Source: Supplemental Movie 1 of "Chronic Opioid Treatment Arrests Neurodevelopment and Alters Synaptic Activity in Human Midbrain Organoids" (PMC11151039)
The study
The authors grow midbrain-like organoids from human induced pluripotent stem cells (FA-11 line, from a healthy donor) and test how their cells respond to short and long exposure to opioids, mainly fentanyl, and to its withdrawal.

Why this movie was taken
It belongs to the short-exposure tests. Live day 180 organoids were loaded with Fluo-4 AM, a calcium dye that gets brighter when calcium rises. Left panel: "Before"; right panel: "After FTY treatment" (FTY = fentanyl). By the methods, previously untreated organoids were recorded before and after adding 74 nM fentanyl; the delay after addition is not clear. The two views are not identically framed, and it is not stated that the same cells appear in both. Fluorescence microscope, room temperature, one image every 2 s by the methods; the printed clock runs from 00:00 to 09:58 min, so the file shows about one frame per 4 s. The colours appear to be an intensity scale, which is not explained. No scale bar.

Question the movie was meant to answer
Does spontaneous calcium activity in the organoid cells differ before and after fentanyl, and if so, how?

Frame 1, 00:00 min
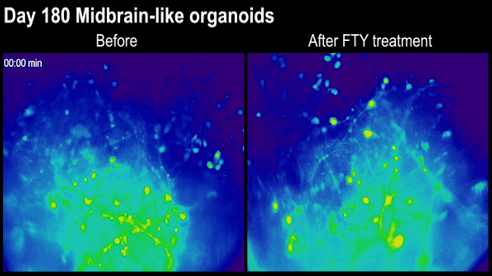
Human stem-cell-derived neurons, probably with astrocytes among them, make up these six-month-old midbrain-like organoids. In such tissue, firing opens voltage-gated calcium channels and gives neurons brief calcium rises, while glia typically produce slower ones by releasing calcium from the endoplasmic reticulum; pumps and exchangers then restore the low resting level. Fluo-4, trapped inside living cells by their esterases, reports these swings.

The experiment asks whether fentanyl alters them. Fentanyl activates the Gi/o-coupled µ-opioid receptor, which in other neurons opens potassium channels and inhibits calcium channels, quieting the cell. In the rodent midbrain, µ agonists also inhibit some GABA neurons (7 of 13 identified in rat, PMC3409171) and can thereby release dopamine neurons from inhibition, so the network effect could go either way.

At the start, both organoid views hold scattered bright cell bodies and thin processes within a diffusely glowing mass, much of it probably out-of-focus signal from thick tissue. Before fentanyl, bright, knobbly processes form a branching mesh deep in the tissue; after it, a few large cell bodies with stout processes stand out, and fine beaded fibres run toward the margin. Rounded cells lie loose outside both edges. A single frame cannot separate high calcium from heavy dye loading, so activity, and any fentanyl effect, must be judged from changes over time.

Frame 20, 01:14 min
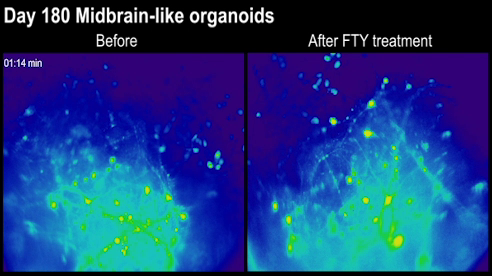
Calcium rises spread slowly through single cells in both views, on top of a slow general dimming. Before fentanyl, a tapered cell in the outer tissue flares at 00:18, one frame after its upper process. At 00:38 calcium appears in one process of a branched cell, fills the body by 00:46 and leaves through another process. A loose cell outside the organoid flashes at 00:38, while a blurred flank cell that rises then takes over 30 s to fade. The rounded flank cell peaks at 01:02 to 01:06, and its rise runs outward along an arching process, roughly two cell-body widths per 4 s.

Spikes would fill a cell within one frame, so these fronts point to calcium release passing from store to store. Mouse astrocytes show seconds-long spread along processes (PMC11089000), so some of these cells may be glia or progenitors; slow release in neurons remains possible.

After fentanyl, a small deep cell flares at 00:02 to 00:06 and its curved process follows at 00:10. The large cell rises at 00:06 to 00:10 with its curved lower process, and both settle by 00:18. The drug has therefore not abolished calcium signalling.

Bleaching probably contributes to the dimming, since both views share it.

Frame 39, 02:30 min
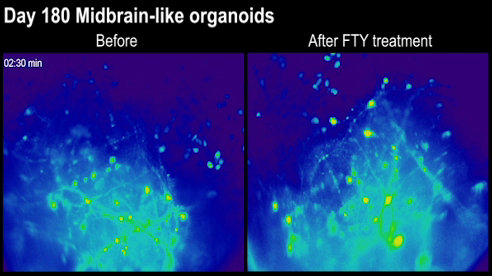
Individual cells still produce calcium rises separately, with no rise shared across the tissue. Before fentanyl, a deep patch near the flank brightens briefly at 01:34, and the loose cell outside the organoid flashes again at 01:42, about a minute after its first rise. A small cell beside the bright rounded one flares at 02:06 and is back near baseline by 02:18. This suggests brief calcium entry or release followed by clearance; a neuron or a glial cell could do it.

At 02:26 to 02:30 an outlying cell's thin, curved process lights in successive segments, the part nearer the cell body coming second. The same process lit at 00:30, and neurites do not grow that fast, so calcium is probably moving inward along an existing process, too slowly for a spike.

After fentanyl, the cells hold nearly steady levels and I see no comparably clear flare. That could fit µ-receptor inhibition, but one quiet minute in an unmatched field cannot be attributed to the drug. The mesh before fentanyl keeps fading gradually, without visible loss of its branches, so bleaching remains likely, although a slow fall in calcium could contribute.

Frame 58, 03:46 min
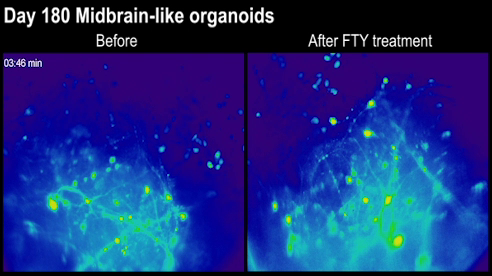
Single cells produce calcium rises in both views, several of them spreading along processes. Before fentanyl, the tapered cell flares at 02:42: its lower process lights first, at 02:38, and its upper process last, at 02:46. At 00:18 the upper process led, so a wave can cross this cell in either direction. The loose cell flashes at 03:02, the small cell beside the rounded one at 03:22, and the blurred flank cell begins a second slow rise by 03:34.

The widest rise peaks at 03:46 in the rounded cell, with a neighbouring spot. Calcium was already in the near part of the arching process at 03:42 and is fading there as the far part brightens. A travelling release wave explains this order better than spikes filling a neuron at once. The rest of the mesh does not join in.

After fentanyl, the slender structure against the large cell flares at 02:46 after a weak rise at 02:34, and a deep band nearby stays up from 02:46 to about 03:02. At 03:38 the small deep cell flares again and its curved process follows at 03:42. The treated view is thus quieter, but its cells still fire repeatedly.

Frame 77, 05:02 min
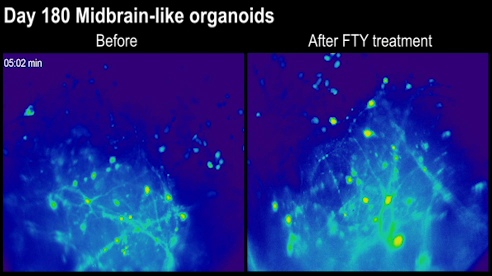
Calcium clears quickly from the rounded flank cell, its arching process and the neighbouring spot, which are near their earlier level by 03:58. The blurred flank cell instead fades over tens of seconds, to about 04:10, and a mesh cell body stays fitfully raised until about 04:18, as repeated store release or slow clearance could produce.

Other cells before fentanyl stay active. The loose cell outside the organoid flashes at 03:54 and 04:58, again about a minute apart, the small cell beside the rounded one at 04:18, and the tapered cell at 04:30, with its lower process leading and its upper one following as at 02:42. Such regular repeats suggest a cell-internal cycle of calcium release and refilling, though pacemaker firing could also set the interval.

A deep patch nearer the core brightens at 04:26 and stays up, with renewed peaks, at 05:02. The outlying cell flares at 05:02 while the mesh stays flat. Its process lit first, at 04:54, and its body followed, again an inward spread.

After fentanyl, I see no clear flare in this interval; the bright cells simply hold steady, so their brightness does not itself indicate activity.

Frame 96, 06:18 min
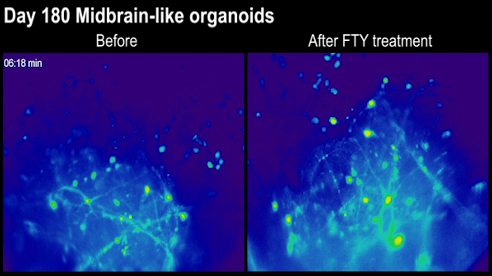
A branched cell in the organoid before fentanyl carries a second calcium wave: its far process lights at 05:30, its body by 05:38 and its other processes at 05:42, and nearly all is clear by 05:54. It entered by the same process at 00:38. This slow inward, then outward spread resembles store-release waves in star-shaped astrocytes more than spikes invading dendrites, but no marker identifies the cell.

A loose cell stays raised from 05:42 to about 06:00, and the loose cell that flashes about once a minute does so at 05:54. The rounded flank cell stays flat while the branched cell is active, then flares at 06:10; its rise reaches the far part of the arching process at 06:14 and is nearly gone by 06:18. The two cells therefore run independently. The deep patch has settled by 05:14, after almost 50 s of repeated rises.

After fentanyl, the large cell signals clearly again. Its curved process lights at 05:38, the rim of its body follows and is strongest at 05:46, and it is clear by 05:54. The body's centre sits at the display's ceiling, so only its rim can show the change. Activity after the drug is sparse, not nearly silent.

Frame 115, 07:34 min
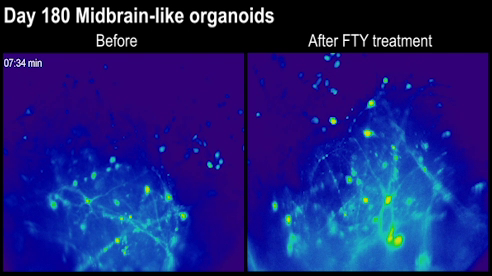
Fentanyl has not silenced every cell: by 07:34 calcium has risen strongly in the slender structure pressed against the large cell after treatment, which was dim one frame before. It also rose strongly at 02:46 and faintly at 06:34, so it signals repeatedly. The large cell does not join in, and its own rises, at 00:06 and 05:42, involved a different, curved process. The slender structure is therefore probably a separate cell. A loose cell outside the treated organoid flashes at 07:18. These cells may lack µ-receptors, escape their inhibition or signal without spikes; disinhibition is possible but untested here.

Before fentanyl, a rounded cell at the margin climbs gradually to a peak at 06:26, then drops within about 10 s, and the loose cell near it flashes at 06:54, a minute after its last rise. The tapered cell flares at 07:22 for the fourth time, its lower process leading and its upper one following, so the same wave path is used again. At 07:30 the small cell beside the rounded flank cell and a mesh cell body brighten together, while most of the mesh stays flat. With cells elsewhere keeping their own times, that coincidence may be chance.

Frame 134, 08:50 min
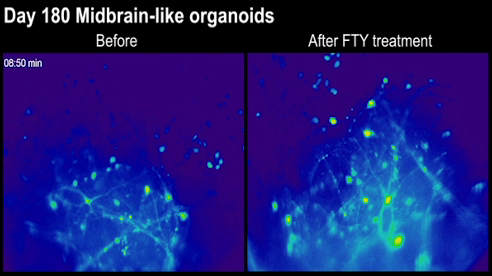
Calcium clears at different speeds in the cells that were active at 07:34. After fentanyl, the slender structure is still raised at 07:38 but back to its earlier level by 07:42, while the large cell body stays bright. At 07:42 the small deep cell flares for the third time, about four minutes after its last rise, and its curved process lights at 07:50, again after the body. The treated tissue can therefore still start, spread and clear calcium signals along the same paths as earlier.

Before fentanyl, the mesh cell body takes longer, with smaller renewed rises until about 07:54. That could reflect repeated firing, slower extrusion or store release. The loose cell flashes at 08:02.

At 08:18 the rounded flank cell flares, by 08:22 the near part of the arching process has joined it, and at 08:26 the far part is bright while the body has almost cleared. The branched cell does not join in. This is the fourth such wave from the rounded cell, at intervals of 2 to 3 minutes, each moving outward, so the arch is most likely its own process. A deep patch on the flank begins to rise by 08:46. Most of both tissues stays quiet.

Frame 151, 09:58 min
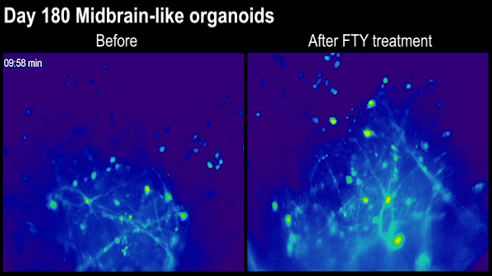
Before fentanyl, single cells keep producing separate calcium rises to the end. A blurred, deep patch low on the flank, already raised at 08:50, peaks about 09:02 and fades by about 09:26; such a slow course would suit store release, perhaps glial, or slow neuronal clearance. The small cell beside the rounded one brightens at 09:18 and the loose cell outside the organoid at about 09:26. The tapered cell flares at 09:34 for the fifth time, and calcium moves into its upper process at 09:38. By 09:58 the rounded flank cell brightens very slightly, too little to call a new event.

After fentanyl, I see no clear rise, and the large cell and its slender neighbour hold steady.

Across the movie, activity is cell-by-cell and often repetitive before the drug, and clearly rarer, though not abolished, after it. That fits µ-receptor inhibition of excitability and calcium entry, but many rises travel too slowly for spikes, and in mouse accumbens a µ agonist raised calcium in astrocytes (PMC6628279), so the drug's expected effect depends on cell type. The fields are unmatched, and bleaching, dye loading or declining health could contribute without a vehicle control here.

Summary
Cells in these six-month-old organoids, probably neurons and glia, raise calcium by letting it in or releasing it from stores, then pump it out; Fluo-4 reports the swings. Before fentanyl, single cells did this on their own schedules. The rounded flank cell fired near 01:06, 03:46, 06:10 and 08:22, a tapered cell five times (00:18, 02:42, 04:30, 07:22, 09:34), and a loose cell about once a minute. Many rises travelled: outward from the rounded cell along its arching process, and through the branched cell (00:38, 05:38) from one process to the body and out by others. Fronts took seconds to pass, which points to store release rather than spikes alone. No rise swept the whole tissue.

After fentanyl, most cells held steady but a few fired repeatedly: a small deep cell (00:06, 03:38, 07:42), the large cell with its curved process (00:06, 05:42) and the slender structure against it (02:46, 07:34). A deep band stayed up from 02:46 to 03:02, and a loose cell flashed at 07:18. Diffuse signal fell in both views, more before fentanyl, probably through bleaching, though falling resting calcium or dye loss could add to it.

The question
The movie answers partly. Spontaneous calcium activity is rarer in the treated view: by one criterion applied to every frame of both, about 50 rises at some 19 places before fentanyl against 11 at about six after it, in similar areas of tissue. The rises that remain look alike, lasting mostly 4 to 20 s and in places spreading along processes. This fits µ-receptor inhibition, but the movie cannot show that fentanyl caused it. The views are not matched and there is no vehicle or washout. Cell type also matters, since a µ agonist raised astrocyte calcium in mouse accumbens (PMC6628279). The count depends on the display scale, and bright cells near its ceiling can hide rises. Bright, steady cells do not indicate activity.

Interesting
1. Calcium crosses single cells over several seconds, moving outward in the rounded cell, and in the tapered cell entering by the upper process at 00:18 but by the lower one later. I am confident of the order, unsure of the mechanism. Mouse astrocytes show seconds-long spread from processes to body (PMC11089000), so these may be glia or progenitors. Tetrodotoxin, thapsigargin and astrocyte-restricted GCaMP with faster imaging would separate store waves from spiking.

2. Some cells repeat at fairly steady intervals: the loose cell every 52 to 84 s, the rounded cell every 132 to 160 s. A cycle of store release and refilling would explain this, as would slow pacemaker firing. Confidence in the timing is good for so few cycles. Blocking stores or voltage-gated channels during longer recordings would test it.

3. After fentanyl, the slender structure and the large cell signal at different times, and the small deep cell fires three times. They may lack µ-receptors or be glia. Confidence in the rises is high, in their cause low. Recording the same cells before, during and after fentanyl, then naloxone and receptor staining, would tell.

